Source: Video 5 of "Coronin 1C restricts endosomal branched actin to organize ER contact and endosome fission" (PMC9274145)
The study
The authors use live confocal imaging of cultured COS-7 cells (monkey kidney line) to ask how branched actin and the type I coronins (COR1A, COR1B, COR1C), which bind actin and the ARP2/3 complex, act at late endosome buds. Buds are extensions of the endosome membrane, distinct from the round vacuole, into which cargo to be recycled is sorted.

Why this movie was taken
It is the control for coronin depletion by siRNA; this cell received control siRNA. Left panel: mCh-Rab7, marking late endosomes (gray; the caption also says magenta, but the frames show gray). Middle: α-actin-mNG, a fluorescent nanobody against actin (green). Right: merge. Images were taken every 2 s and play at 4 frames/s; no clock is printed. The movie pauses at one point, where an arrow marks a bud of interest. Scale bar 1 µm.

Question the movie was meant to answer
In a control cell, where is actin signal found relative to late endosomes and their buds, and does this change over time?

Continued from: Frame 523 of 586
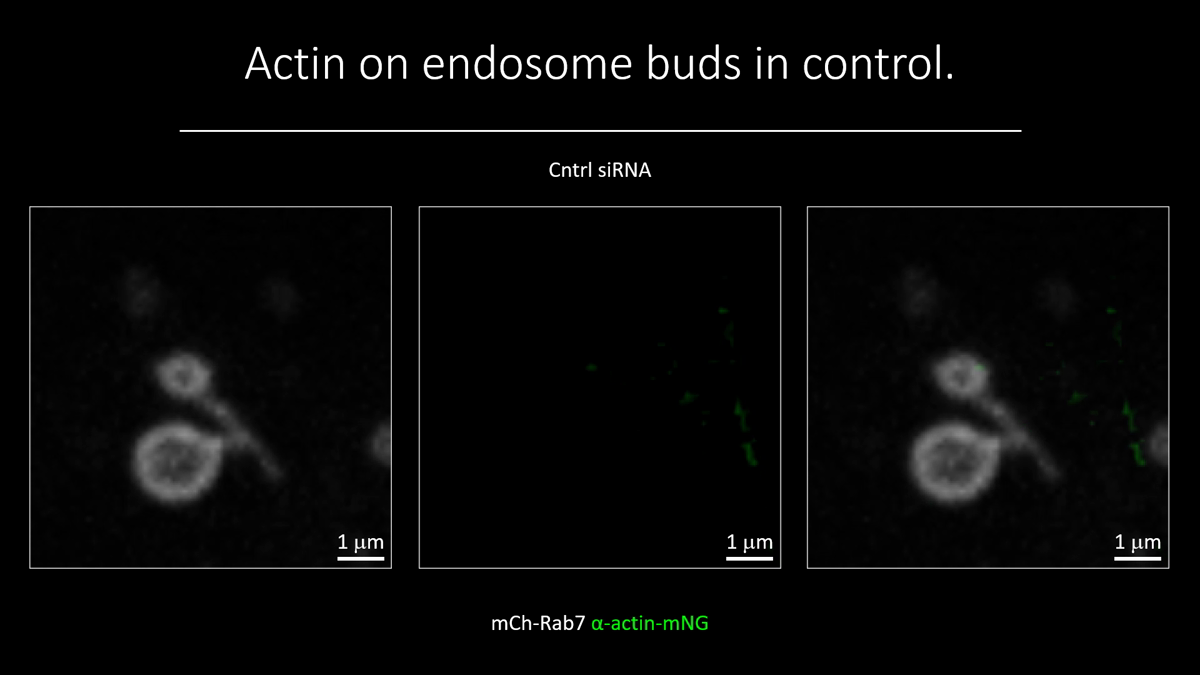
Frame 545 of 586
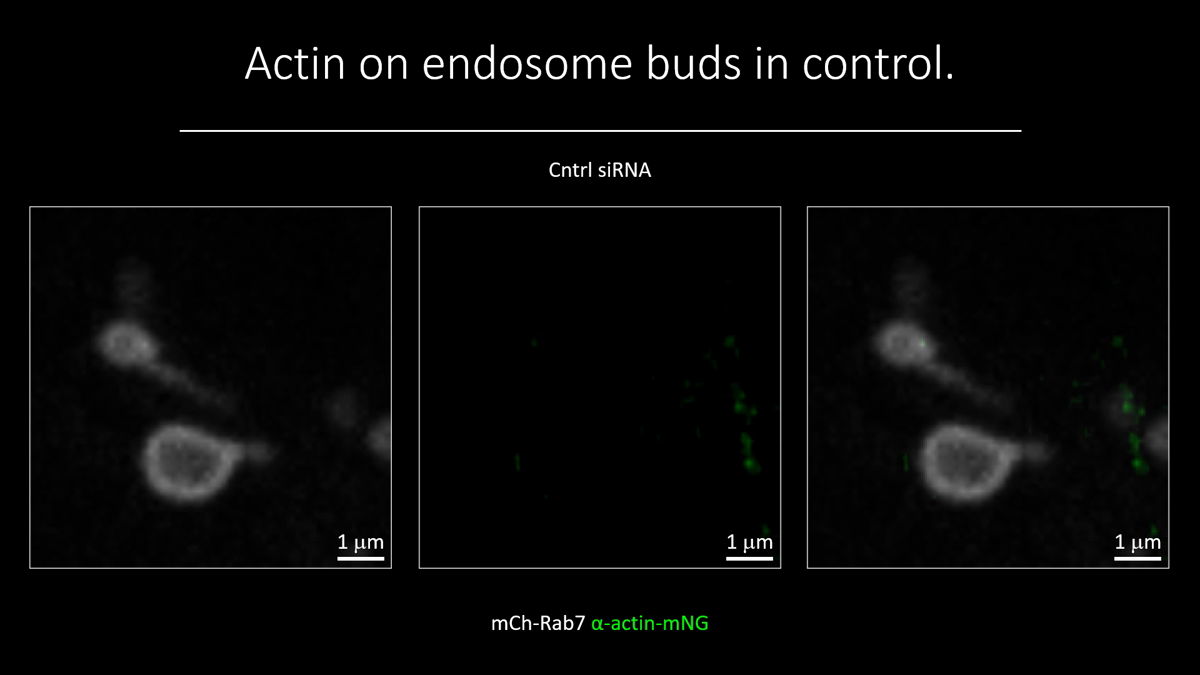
The two vacuoles part, and each keeps a Rab7-positive extension. The small vacuole's tubule first crosses the large vacuole's drawn-out point, then meets it end to end as the small vacuole moves away. By the end a gap separates them, with a long, tapering tubule on the small vacuole and a short stub with a blunt end on the large one. The small vacuole's tubule still reaches about 2.7 µm from its centre, against about 3 µm before, whereas a cut where the two first crossed would have taken off roughly 0.7 µm. Release of a tether between two separate extensions therefore fits best. A small piece of the tubule's tip could still have stayed on the large vacuole, and the tapering end may lie partly out of focus. The small vacuole's tubule moves with it and remains joined to it.

Actin returns as a strong patch on the small vacuole's rim beside the neck, then shrinks to a faint speck. This supports anchoring on the vacuole side and repeated turnover, although focus could contribute. A weak actin speck lies where the extensions meet before parting, but it is no stronger than stray specks, so a role in separation is unproven.

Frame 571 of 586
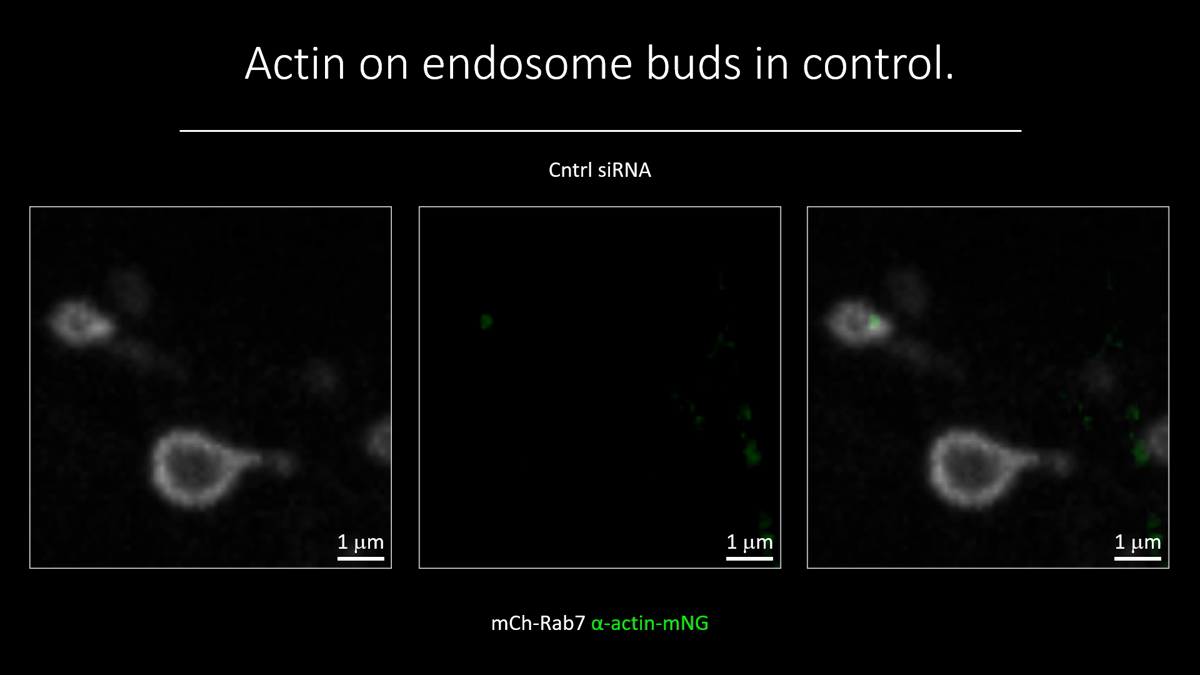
The small vacuole moves away with its tubule trailing, and actin reassembles on its rim near the tubule's base. The speck first brightens into a compact punctum, then broadens over a Rab7-bright point on the vacuole, further supporting repeated assembly at a lasting site, though focus could contribute. The tubule first develops a brighter spot beyond a dim stretch next to the vacuole, then fades along its length. The dim stretch could suggest thinning toward fission, but it still carries Rab7 well above background, and the tubule's tip shifts a little over 1 µm with the vacuole and in the same direction, so the two are probably still joined by a thin neck. Loss of focus would also explain the overall fading.

The large vacuole's stub lengthens and narrows behind a dim, swollen tip, probably under motor pull, again without detectable actin. The movie is then held on its final image, so the stillness that follows says nothing about the link's stability, and fission of the bud remains unproven.

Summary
Late endosomes sort recycling cargo into buds. In other work, WASH and ARP2/3 build branched actin at these sorting domains and at the base of endosomal tubules (PMC3380866, PMC8047104). Here, a small Rab7 vacuole has a bud with a compact actin patch at its neck from frame 1. Through frame 233 the bud swings, bends and lengthens while actin stays near its base, halving and recovering in brightness and repeatedly extending an arm (frames 90–158). Just before the pause another endosome probably slides along the bud to its tip as the bud stretches (frames 204–242). The image is held from frame 241 to 362, with the arrow shown for most of that time. Afterward the bud shortens and re-extends as thin tubules. Neck actin nearly vanishes for about 10 s (frames 440–470) and returns, then comes and goes on the vacuole rim to the end. Fission of this bud is never established, and its tubule still seems joined when the movie ends. The large vacuole loses one link (frame 53), extends a tubule (frame 83), docks with the small vacuole (frame 173) and later parts from it, mostly without detectable actin. Each 2 s image lasts about 7.5 video frames, so about 64 s precede the pause and 54 s follow it.

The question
In this control cell, actin concentrates in a patch about 0.3–0.4 µm long at the bud's base or neck, often toward the vacuole side, rather than coating the vacuole or the bud. Frames 1, 53, 121 and 393 show this clearly. In the authors' coronin-depleted cell, three clear bud patches at the paused frame were about 0.9–1.2 µm long by the same measure, so compactness is what this control shows. The patch follows the moving membrane, but its intensity fluctuates severalfold: strongest around frame 211, nearly absent at frames 440–470, and partly rebuilt later. The nearby bundle fades steadily to a few percent of its starting signal, so bleaching or a slow focus change probably contributes to the late weakness. It cannot explain the patch's recoveries. The large vacuole shows only brief rim actin (frames 393–440). The movie therefore answers the location clearly for one bud and the change over time fairly well. It does not show whether the actin is branched or affects fission, and one cell per condition cannot establish what coronin does.

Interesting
1. The actin site outlasts its actin. The neck stays Rab7-bright while actin nearly disappears and returns (frames 417–493), and the bundle keeps dimming as the patch recovers. A lasting membrane domain may re-recruit nucleators. I am fairly confident that the actin itself turned over; a small local focus shift is the main alternative. Fast z-stacks with tagged WASH or FAM21, plus photobleaching of the patch and ARP2/3 inhibition, would test this.

2. The large vacuole extends tubules without detectable actin (frames 83 and 571). Motor pulling may suffice for extension, with actin reserved for certain sorting domains; in other work, tubules are still pulled out when branched actin is impaired (PMC8047104). The lack of detectable actin is fairly secure; motor pulling is a guess. Imaging microtubules and cargo, with brief nocodazole treatment, could separate these roles.

3. The neck patch repeatedly sends an arm toward the nearby actin bundle, then loses it (frames 90, 105–128 and 158), and a loose actin cluster later remains in the space between (frames 233–493). This could be filament outgrowth or transient capture by the bundle. I have low to moderate confidence, since no lasting connection forms. Super-resolution imaging with ARP2/3 and formin inhibitors, comparing buds near and far from bundles, would help.

